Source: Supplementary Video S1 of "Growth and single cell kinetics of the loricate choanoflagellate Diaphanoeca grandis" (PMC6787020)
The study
The authors grow Diaphanoeca grandis, a single-celled choanoflagellate isolated from a Danish fjord, on the bacterium Pantoea sp. as prey. They follow individual cells for up to 6 days to relate the timing of life-history stages to culture growth. The cell body (protoplast, about 4–6 µm) sits inside a basket of silicate strips, the lorica (about 16 × 28 µm), which has an opening called the chimney.

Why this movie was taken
It documents one parental cell, marked by an arrow, and its neighbours, 2.6 days after inoculation. Cells are wild isolates in sterilised seawater (salinity 10‰, 15 °C) in a 96-well plate, imaged on the well bottom with an oCelloScope automatic digital microscope (4x optical, 200x effective magnification). There are no stains or fluorescent markers; each greyscale image is assembled from the in-focus planes of 15 raw images. Single panel, one scan per minute, 100 min in total; many file frames are repeats. No clock or scale bar is visible. The starting prey concentration of this well is not stated.

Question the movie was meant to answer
What do the arrowed cell and its neighbours do over this period, and how long does each change take?

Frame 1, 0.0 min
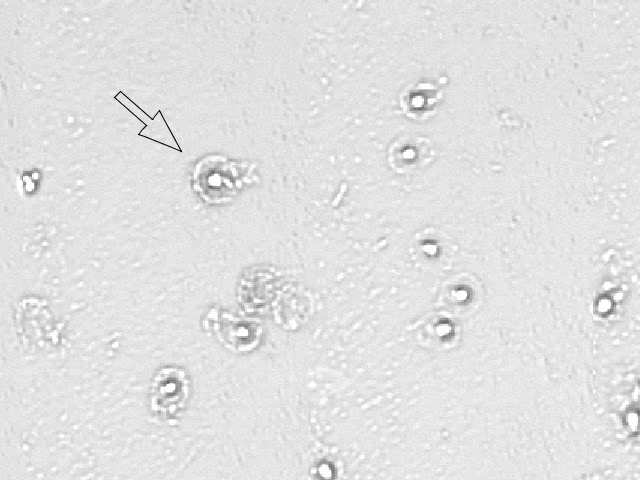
Each *Diaphanoeca grandis* here is a single filter-feeding cell, its protoplast hung inside a lorica of silica strips. In feeding cells, as known from other work, the flagellum draws water in through the lorica and across a microvillar collar that sieves out bacteria, and the filtered water leaves by the chimney. Flagellum and collar are not resolved here.

Division in loricate cells of this kind is known to be tectiform. The parent makes a full set of strips beforehand and stores them at the collar; mature *D. grandis* hold four bundles just before dividing (PMC5046948). One daughter keeps the old lorica, while the other leaves with the strips and assembles its own. The movie can time these steps, along with any loss of the protoplast or lorica.

At this moment the arrowed cell has one compact, refractile protoplast within its lorica, so division is not evident. Refractile material runs from the protoplast out along one side, probably toward the chimney. It could be stored strips, which would mean the cell is preparing to divide, or bacteria and debris caught there; one frame cannot decide. Most neighbours also hold a single protoplast. Two granular outlines beside the cell below, and one farther off, lack a bright body and are probably empty loricae left by dead or departed cells. Small specks between cells may include *Pantoea* prey, but one frame cannot tell suspended food from particles settled on the bottom.

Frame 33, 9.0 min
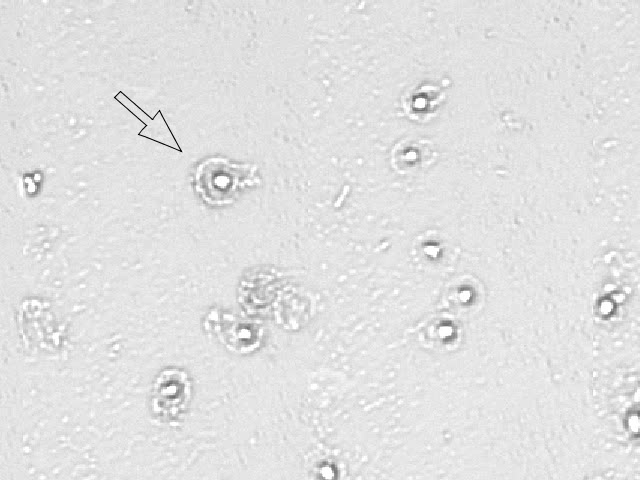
The arrowed cell has withdrawn the refractile extension that pointed toward the presumed chimney and has moved forward inside its lorica, which may be an early step toward division. The extension merges with the protoplast from about 2 min and is gone as a separate feature by about 5 min. Meanwhile the protoplast shifts toward the chimney by roughly a third to a half of its width, relative to its own basket, and changes from nearly round to oval. It is still a single, somewhat oval body at 9 min, about 1.3 to 1.4 times as long as wide.

Pulling in a feeding structure before division would make sense, though a feeding cell drawing in a food-bearing extension or prey is also possible. Cleavage has not begun. The outer granular material stayed in place, so the earlier trail probably had two parts: an inner one belonging to the cell and an outer one on the lorica or chimney.

The neighbours keep their single protoplasts, and the probable empty loricae persist unchanged. Most specks between the cells also stay where they were, so they are probably settled on the bottom and say little about suspended food.

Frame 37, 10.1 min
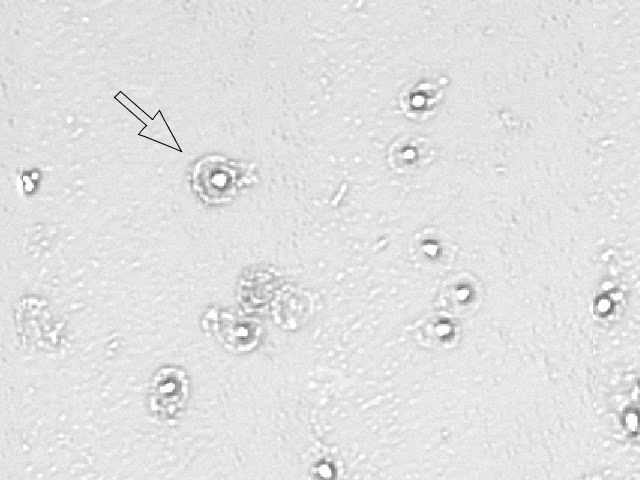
The arrowed cell has now rounded up. Its protoplast, oval from about 5 to 9 min, becomes nearly round at 9.5 min and is only slightly oval at 10.1, still single and without a furrow. The extension has stayed withdrawn for about five minutes, which makes brief handling of prey less likely and fits rounding before division. A thin refractile arc now lies just ahead of the protoplast on the presumed chimney side. It could be a remnant of the collar or stored strips, but at this resolution its nature is a guess. The outer granular material has not moved.

The neighbours keep single protoplasts in intact loricae. Living cells, probable empty loricae and the rod-shaped particle shift together by the same small amount, so this is drift of the image, not swimming or flow.

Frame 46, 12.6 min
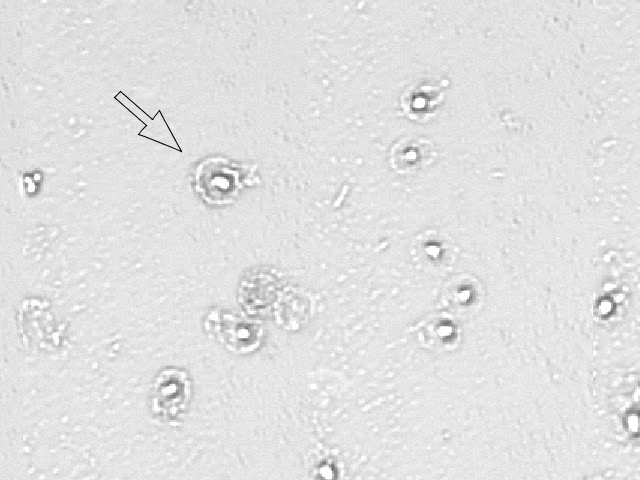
The arrowed cell has begun to elongate about three minutes after rounding up. Its protoplast is nearly round at 9.5 min, slightly oval at 11.5, and by 12.6 min about twice as long as wide, lying obliquely with one end toward the presumed chimney. The marked change therefore took no more than a scan or two. The lorica and the granular material outside it keep their form, so the protoplast itself is changing within a fixed basket.

This is probably the start of cleavage, with the cortex drawing the rounded cell out before or as a furrow forms, and it strengthens the pre-division reading of the earlier rounding. No second body is resolved, however, so a tilt of the protoplast remains possible. The refractile arc ahead of the cell has meanwhile become a sharper, angled line close to the protoplast; it may be stored strips gathered where a departing daughter would take them, but it could also be collar.

The neighbour below, farther toward the side of the empty loricae, has had an elongated core throughout without separating, so elongation alone does not prove division. The other neighbours show no comparable change.

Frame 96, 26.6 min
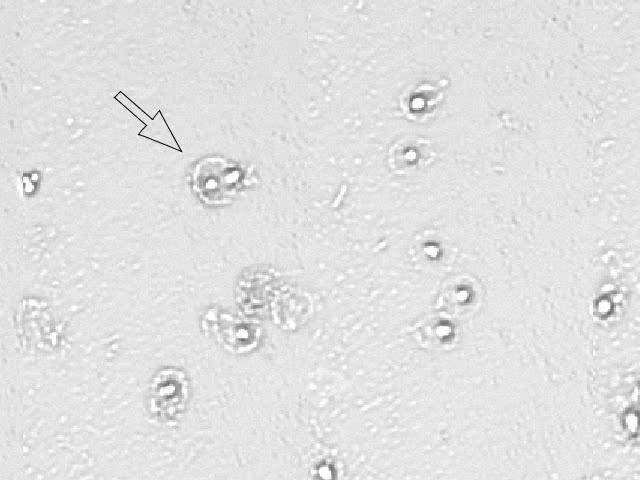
The arrowed cell has divided, and both daughters are still inside the parental lorica. The protoplast that was elongating at 12.6 min is notched into two adjoining lobes by 13.7 to 14.3 min and forms two distinct bodies by about 15.4, so visible cleavage took about three minutes. This confirms that the earlier withdrawal of the extension and rounding were probably preparation for division.

The daughters then moved apart, mostly by about 19.6 min. One, now compact and round, settled back into the basket. The other first lay on one side of the chimney line, swung across it by about 18.5 min and is now longer and oblique near the chimney. The refractile arc ahead of the parent stayed sharp while the lobes formed and could no longer be told apart by about 16 min, as the outer daughter moved into its place. If it was stored strips, that daughter may have taken them over, but strips and any bridge between the daughters are unresolved.

This asymmetry fits tectiform division: the inner daughter probably keeps the lorica, and the outer one is probably the juvenile that will leave. Neither has left. The neighbours do not divide. The lower cell with the elongated core remains unchanged, so its shape was not early cleavage.

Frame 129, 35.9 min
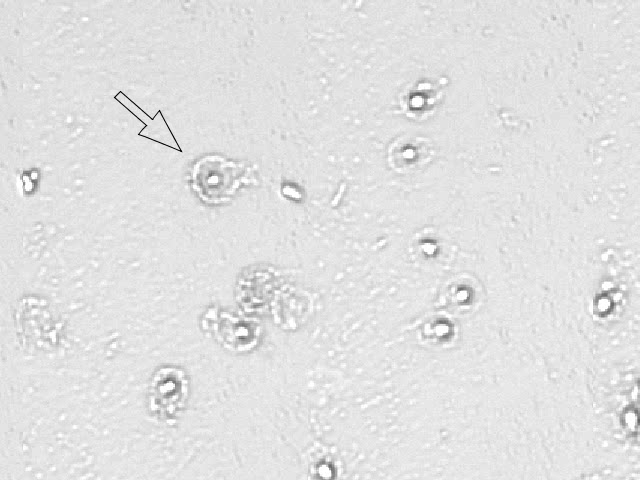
The outer daughter has left the parental lorica as a juvenile without a visible basket, while its sister stays inside. It held its place near the chimney until about 30 min, edged outward by 30.8, straddled the chimney outline at 31.9, lay at its tip by 33.0 and was free by 33.6. Exit therefore took about three minutes, beginning some 15 minutes after two bodies were first distinct.

The juvenile first moves off obliquely to one side. Then, between 34.7 and 35.8 min, it turns and crosses the line of the chimney, covering more than two body lengths in one scan. Nearby particles stay put and the path bends, so it probably moves by itself, perhaps with a flagellum, which is unresolved. Local flow from its sister could still carry it in part.

The old lorica and its outer granular material remain, so that material was probably not the stored strips, one possibility raised at the start. The departing strips are unresolved, and no new lorica is visible around the juvenile. This supports the tectiform reading: one daughter inherits the basket, the other must build one. The neighbours show no clear division.

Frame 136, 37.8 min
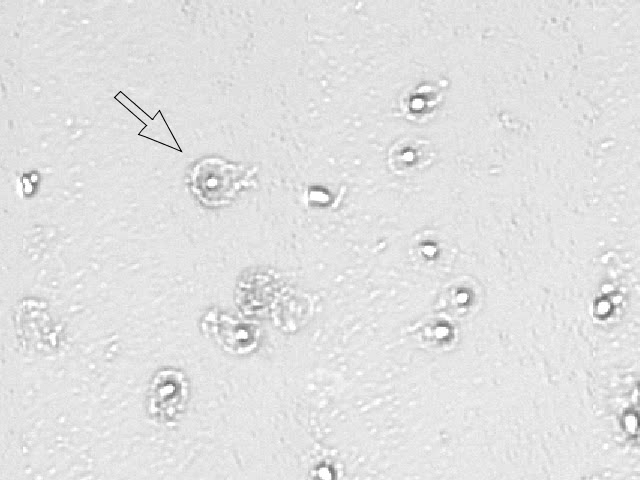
The juvenile is still dispersing without a visible basket, but slowly. By 36.4 min it has turned its long axis almost in line with the direction away from the parental chimney. One more step by 37.8 min brings it beside the rod-shaped particle, where the two touch or overlap. Each step is a little under its own body length per scan, so its net progress is far slower than free flagellar swimming would allow. It may be creeping or gliding near the well bottom, or swimming in ways that one image a minute misses. These two steps lead outward near the chimney's line, so its sister's outflow remains a possible contribution. However, the juvenile had just crossed that line sideways by a larger step, which outflow alone would not explain.

The juvenile's outline looks broader at 37.8 min. This could be early spreading of the stored strips, but tilt, focus or the abrupt image edge beside it could do the same, and no lorica is resolved.

The sister stays compact within the old lorica, and the neighbours do not change.

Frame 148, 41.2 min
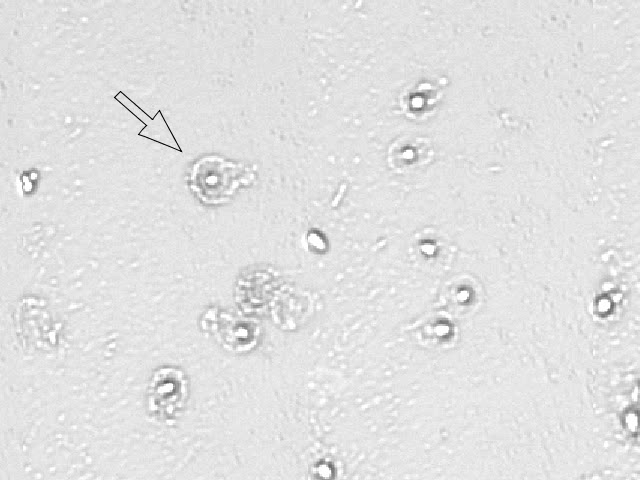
The juvenile has changed course and then almost stopped, still without a visible lorica. Between 37.8 and 38.9 min it turned away from the chimney's line and moved about two body lengths toward the pair of probable empty loricae. It has made only small shifts and turns since. The rod-shaped particle it had met stayed behind unchanged, so the contact was brief or only an overlap.

This sideways step while nearby particles held still makes the sister's outflow an unlikely sole cause and favours the juvenile's own motility, probably flagellar, although the flagellum is unresolved. The pause could be settling before lorica assembly, but it covers only a few scans.

The juvenile's outline narrowed at 38.9 min and became a fuller, smooth oval by 40.1 min. The broadening at 37.8 min was therefore probably tilt or an imaging effect rather than spreading strips.

The sister remains compact in the inherited lorica, and no neighbour divides.

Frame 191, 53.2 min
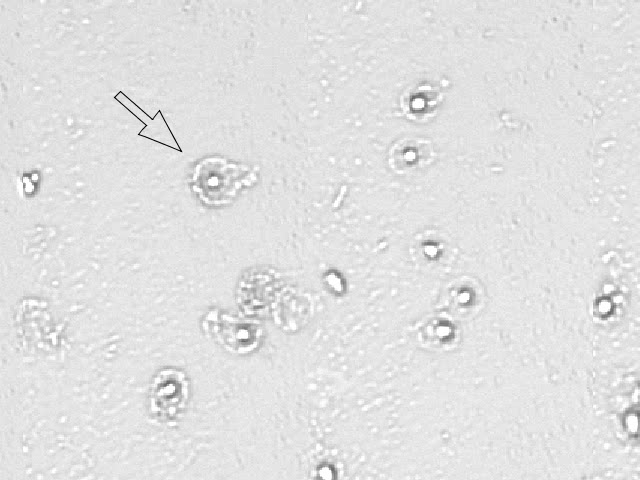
The juvenile is still dispersing without a visible basket, so the pause suggested at 41.2 min was not the start of settling. It takes two larger steps by 42.3 min, each about two thirds of a body length, then drifts past the side of the paired, probably empty loricae. Its net progress is about two body lengths in 12 minutes, with sideways wobbles and small reversals. That is much slower than its departure, when it could move more than two body lengths between scans.

Successive steps show little common direction, so this phase gives no clear sign of steady self-propelled creeping. Feeble flagellar beating, weak feeding currents and thermal jostling of a loose cell could all contribute, while the rod-shaped particle and other cells stay put.

Its outline remains a smooth, bright oval 19 minutes after it left the parent. Dividing *D. grandis* are known to hand over strips in bundles, and juveniles caught during assembly lack a flagellum while the strips are moved into position (PMC5046948). Here assembly has not visibly begun, and any bundle is unresolved.

The sister stays compact and central in the inherited lorica, with no sign of another division. Whether she has resumed feeding cannot be judged. No neighbour clearly divides or leaves its lorica.

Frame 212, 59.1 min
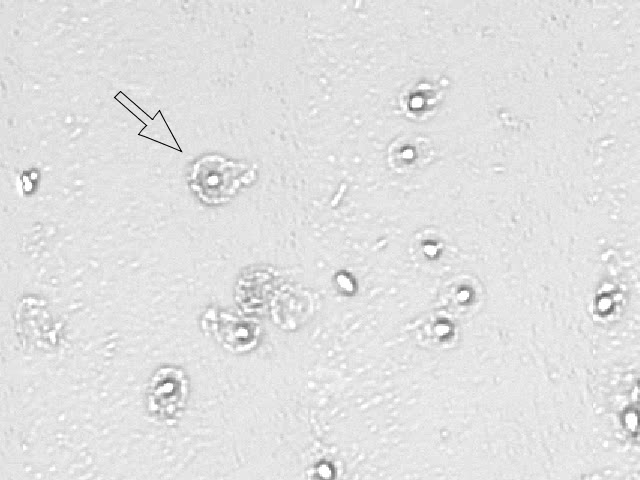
The juvenile is now almost stationary, still without a visible lorica about 25 minutes after leaving its parent. It advances only about half its body length in six minutes, away from the paired, probably empty loricae and toward the nearest living neighbours. On the way it wanders sideways, reverses slightly and tilts a little.

The rod-shaped particle and the loricae hold their places, so the wandering belongs to the juvenile. Steps this small, often turning back on the one before and not consistently along its long axis, are about what thermal jostling or weak feeding currents could give a loose cell this size. Steady self-propulsion is therefore unlikely in this interval, although feeble flagellar beating remains possible.

Its outline is still a smooth, bright oval, so strip spreading has not visibly begun. The slowdown may precede settling, but the 41.2 min pause gave way to renewed movement.

The sister stays compact in the inherited lorica, and no neighbour clearly divides or leaves.

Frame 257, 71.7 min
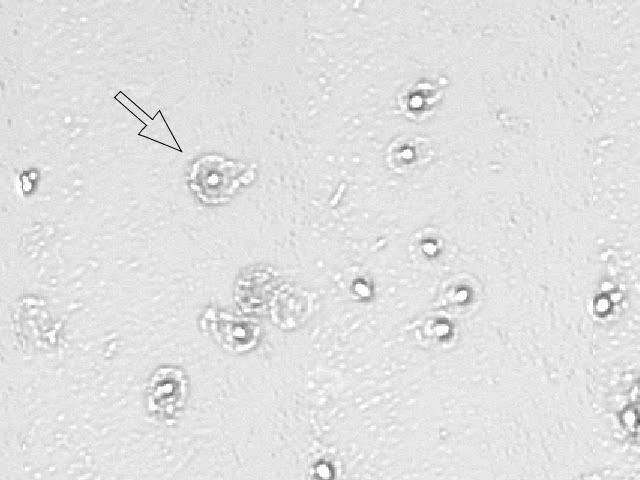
The juvenile has probably begun building its own lorica, about 36 to 38 minutes after leaving the parent. Until about 65 min it only wobbles in place. It then shifts about half a body length toward the living neighbours by 67.5 min and has nearly stopped by 69.2, still a long, smooth oval. From about 70.0 min its bright body shortens, and faint new specks and a partial outline appear close beside it on the side away from those neighbours. They stand farther off by 71.7 min. One bright speck there is an older particle on the bottom that the juvenile had been lying against, but the rest was not there before the cell arrived.

In loricate choanoflagellates the juvenile is known to move stored strips into position around itself, and *D. grandis* juveniles have been seen doing so without a flagellum (PMC5046948). A change over one to two minutes fits that process. If a strip bundle lay against the cell, its spreading could account for part of the lost length. However, tilt could also shorten the outline, so an enclosing basket must persist to confirm this.

The sister stays compact in the inherited lorica, and no neighbour visibly divides.

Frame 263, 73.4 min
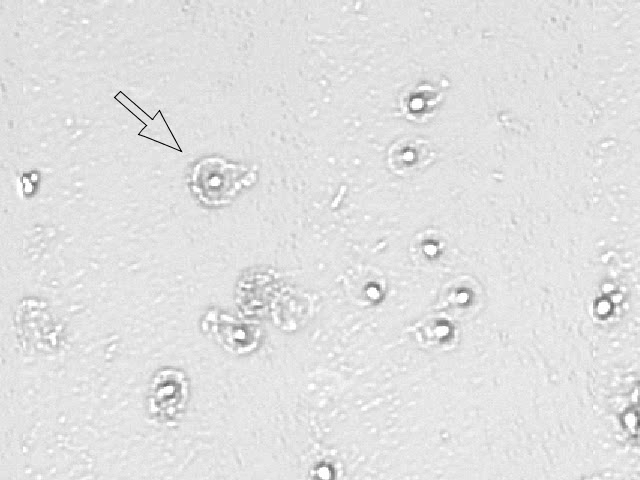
The juvenile is very probably assembling its lorica: a faint outline now stands off from the protoplast and curves most of the way around the space beside it, on the side away from the nearest living neighbours. Short pieces that appeared close to the cell from about 70 min stand farther off at 72.8, and by 73.4 min they join a thin, nearly closed basket outline. None of this outline was on the bottom before the juvenile came, which makes settled bacteria or a simple tilt unlikely.

Meanwhile the protoplast shortens from an oval toward a round body and shifts by roughly half its own length toward those neighbours. The cell and the far wall are therefore separating, leaving the protoplast near one end of the forming basket. In other tectiform species, the collar microvilli slide the stored strips forward and outward as the cell settles at the rear. That probably happens here, although strips and microvilli are unresolved.

The visible change spans about three to four minutes so far, after some 36 minutes without a basket. The sister stays compact in the old lorica, and no neighbour visibly divides.

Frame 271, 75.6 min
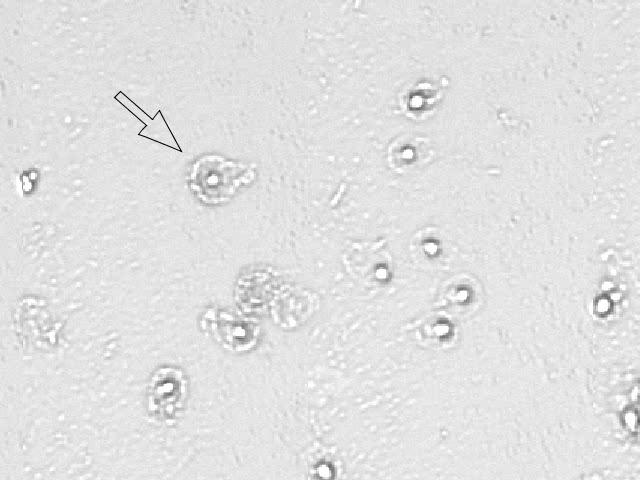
The juvenile now has its own lorica, at least in outline: the thin, nearly closed outline of 73.4 min has persisted and become a clearer basket about as wide as those of its neighbours, with the small round protoplast near one end. Visible assembly therefore took roughly three to five minutes, from about 70.0 min to between 73.4 and 75.6, after about 36 minutes without a basket. Because the outline has lasted several scans and moved with the cell, tilt or chance bacteria are now unlikely, although single strips are unresolved.

Between 74.5 and 75.6 min the protoplast moves about its own length toward the small rod and the living neighbours, and the basket travels with it. Cell and basket are therefore probably already mechanically linked. A restarting flagellum could drive this shift, as could local feeding currents, and part of the clearer outline may come from the basket turning.

The sister stays compact in the inherited lorica, and no neighbour visibly divides.

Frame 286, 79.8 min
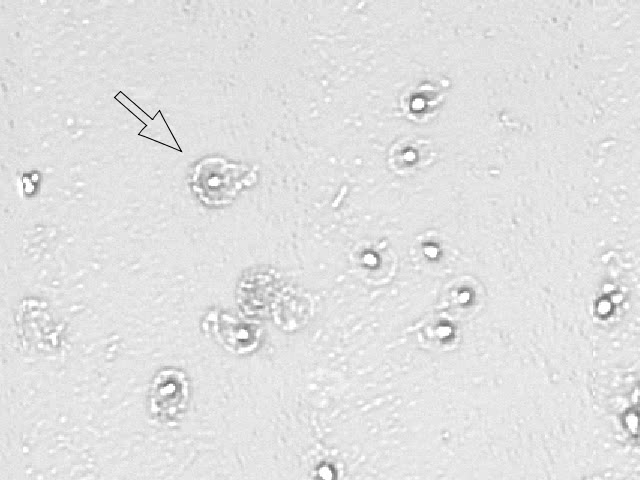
The juvenile is now settled in its own lorica, and the basket outline has held for several minutes. This makes assembly nearly certain, although single strips are still unresolved. Until 76.2 min the protoplast sits at the end of the basket nearer the living neighbours. By 76.7 min it lies almost twice its rounded diameter away, near the opposite wall, where the flatter side of the basket faces the small rod.

The basket outline keeps nearly the same place and size during this jump. The protoplast has therefore either moved across a basket that stayed still, perhaps being drawn to its hanging position, or the whole unit has turned about its own centre. The wall carries no mark that separates these, and nothing here shows a flagellum driving either. The small rod beside it stays put, so a general local flow is an unlikely cause. From 77.3 min both are nearly still, so the unit may have come to rest on the bottom. Whether feeding has begun cannot be seen.

The sister remains compact in the inherited lorica, and no neighbour visibly divides.

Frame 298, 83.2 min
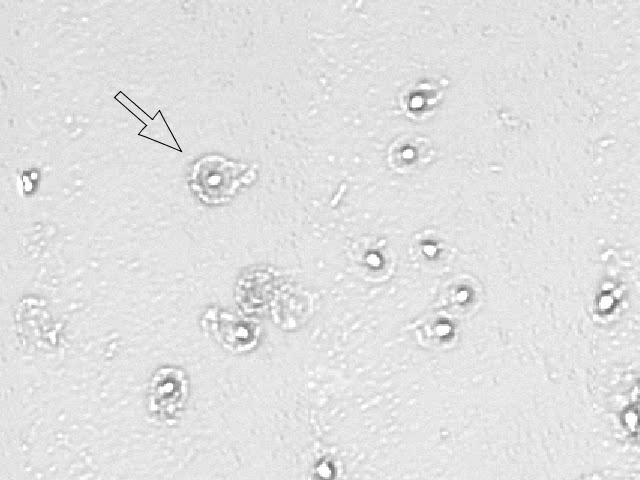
The juvenile is making only a small adjustment in its new lorica. Relative to the stationary rod and its neighbours, the protoplast creeps about a third of its length toward the living neighbours, mostly after 81.5 min. The basket wall on that side barely follows, so the protoplast now sits closer to it. The cell may be repositioning inside the basket, or the whole unit may be turning slightly. Either way, the outline has persisted for over seven minutes, which supports a finished or nearly finished lorica. Feeding remains unresolvable.

A living neighbour well beyond this group may be starting to prepare for division. Since the first frame its protoplast has held one place, with two refractile bodies just ahead of it on the side of the granular material, probably the chimney side. From about 82.3 min the protoplast moves toward them, by roughly a third of its width by 83.2. The arrowed parent also moved forward as its extension was withdrawn, before it divided. The neighbour's outline is still within its earlier range of shapes and no furrow is resolved, so feeding movement or tilt could look the same.

The sister stays compact in the inherited lorica.

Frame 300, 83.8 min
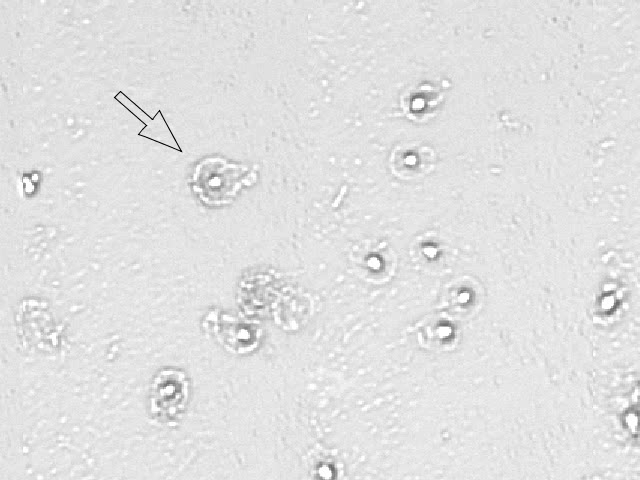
The juvenile stays settled in its new lorica. Its protoplast and basket wall hold nearly the same spacing once the small drift shared by the whole field is removed, which fits a unit at rest, although one scan is a short test.

Another loricate cell, the one beyond the rod-shaped particle from the sister, slides by about four tenths of its protoplast width toward the juvenile's group, and its basket travels with it. Neighbouring cells and particles do not shift this way, so protoplast and lorica move as one loosely anchored unit. Thrust from its own feeding flagellum could produce this small shift, as could local currents, since no flagellum is resolved.

The distant neighbour that had begun to move forward is now clearly oval, about one and a half times as long as wide, with its long axis toward the granular material. The two refractile bodies ahead of it still stand apart from it. A forward shift followed by an oval shape resembles the arrowed parent in its first minutes, so preparation for division becomes more likely, but there is no furrow or second body.

The sister stays single and compact in the inherited lorica.

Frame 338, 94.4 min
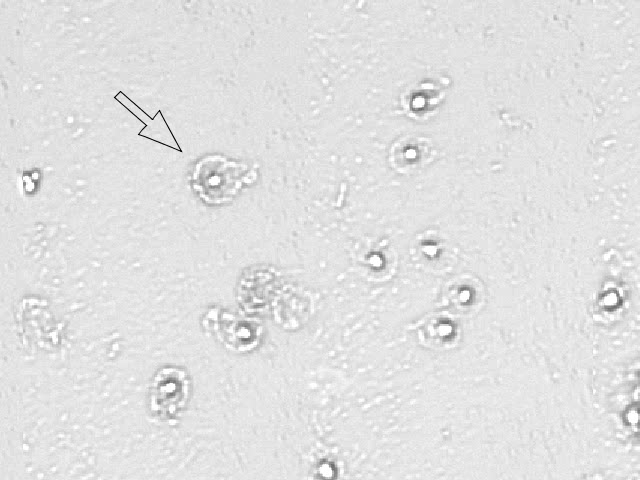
The distant neighbour is probably preparing to divide, through changes much like those of the arrowed parent. Its protoplast has moved forward by more than half its width by 86 min and stays oval until about 93, up to twice as long as wide. Over the same time the two refractile bodies ahead of it shrink, and by about 89 min only small remnants are left. At 94.4 min the protoplast becomes rounder again, with a faint refractile rim on its chimney side. The parent also withdrew its extension, turned oval for several minutes and rounded up shortly before cleaving. A change that lasts about ten minutes is unlikely to be tilt alone, but no furrow or second body is present.

The juvenile stays at rest in its new lorica. The basket outline has now lasted about 19 minutes since it was clearest at 75.6 min, and the protoplast holds its place within it apart from the small drift shared by the whole field. This supports completed assembly, although whether it is feeding remains unresolved.

The loricate cell that slid toward the juvenile's group is back in place by 86.0 min, the very next scan, its basket with it, and then stays put. A loosely anchored unit rocking under its own thrust or weak currents would do this.

The sister remains single and compact in the inherited lorica.

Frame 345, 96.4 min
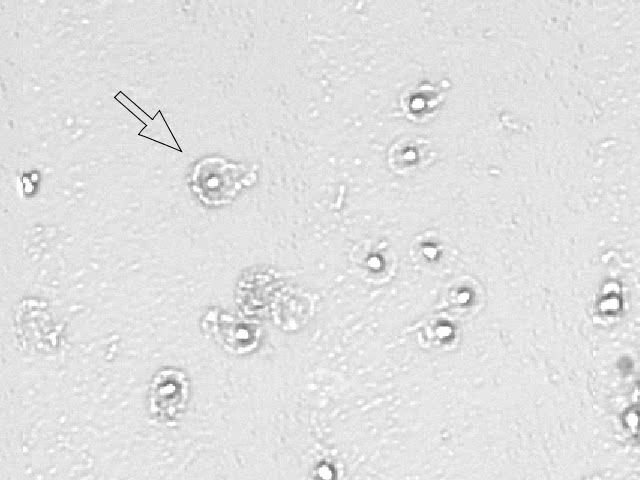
The distant neighbour is changing shape as if about to cleave, but it is still one body. Its protoplast is nearly round at 95.2 min, then by 95.8 becomes wide and flattened, about twice as long across the chimney axis as along it, and stays so at 96.4. At the same time a bright, curved cap appears just ahead of it on the presumed chimney side, separated by a dark band, where the two refractile bodies had lain earlier. The cap could be mistaken for a daughter cell. However, the arrowed parent had a similar refractile arc ahead of its protoplast just before and during cleavage, so stored strips or collar material are more likely. Nothing in the image identifies it.

This sequence of rounding, a bright arc and elongation repeats that of the arrowed parent and makes division probable, though no furrow is yet resolved.

A dark, blurred body comes into view by 95.2 min between this cell and the next one and shifts slightly. It could be an out-of-focus cell or debris.

The juvenile stays in its new lorica and the sister remains single.

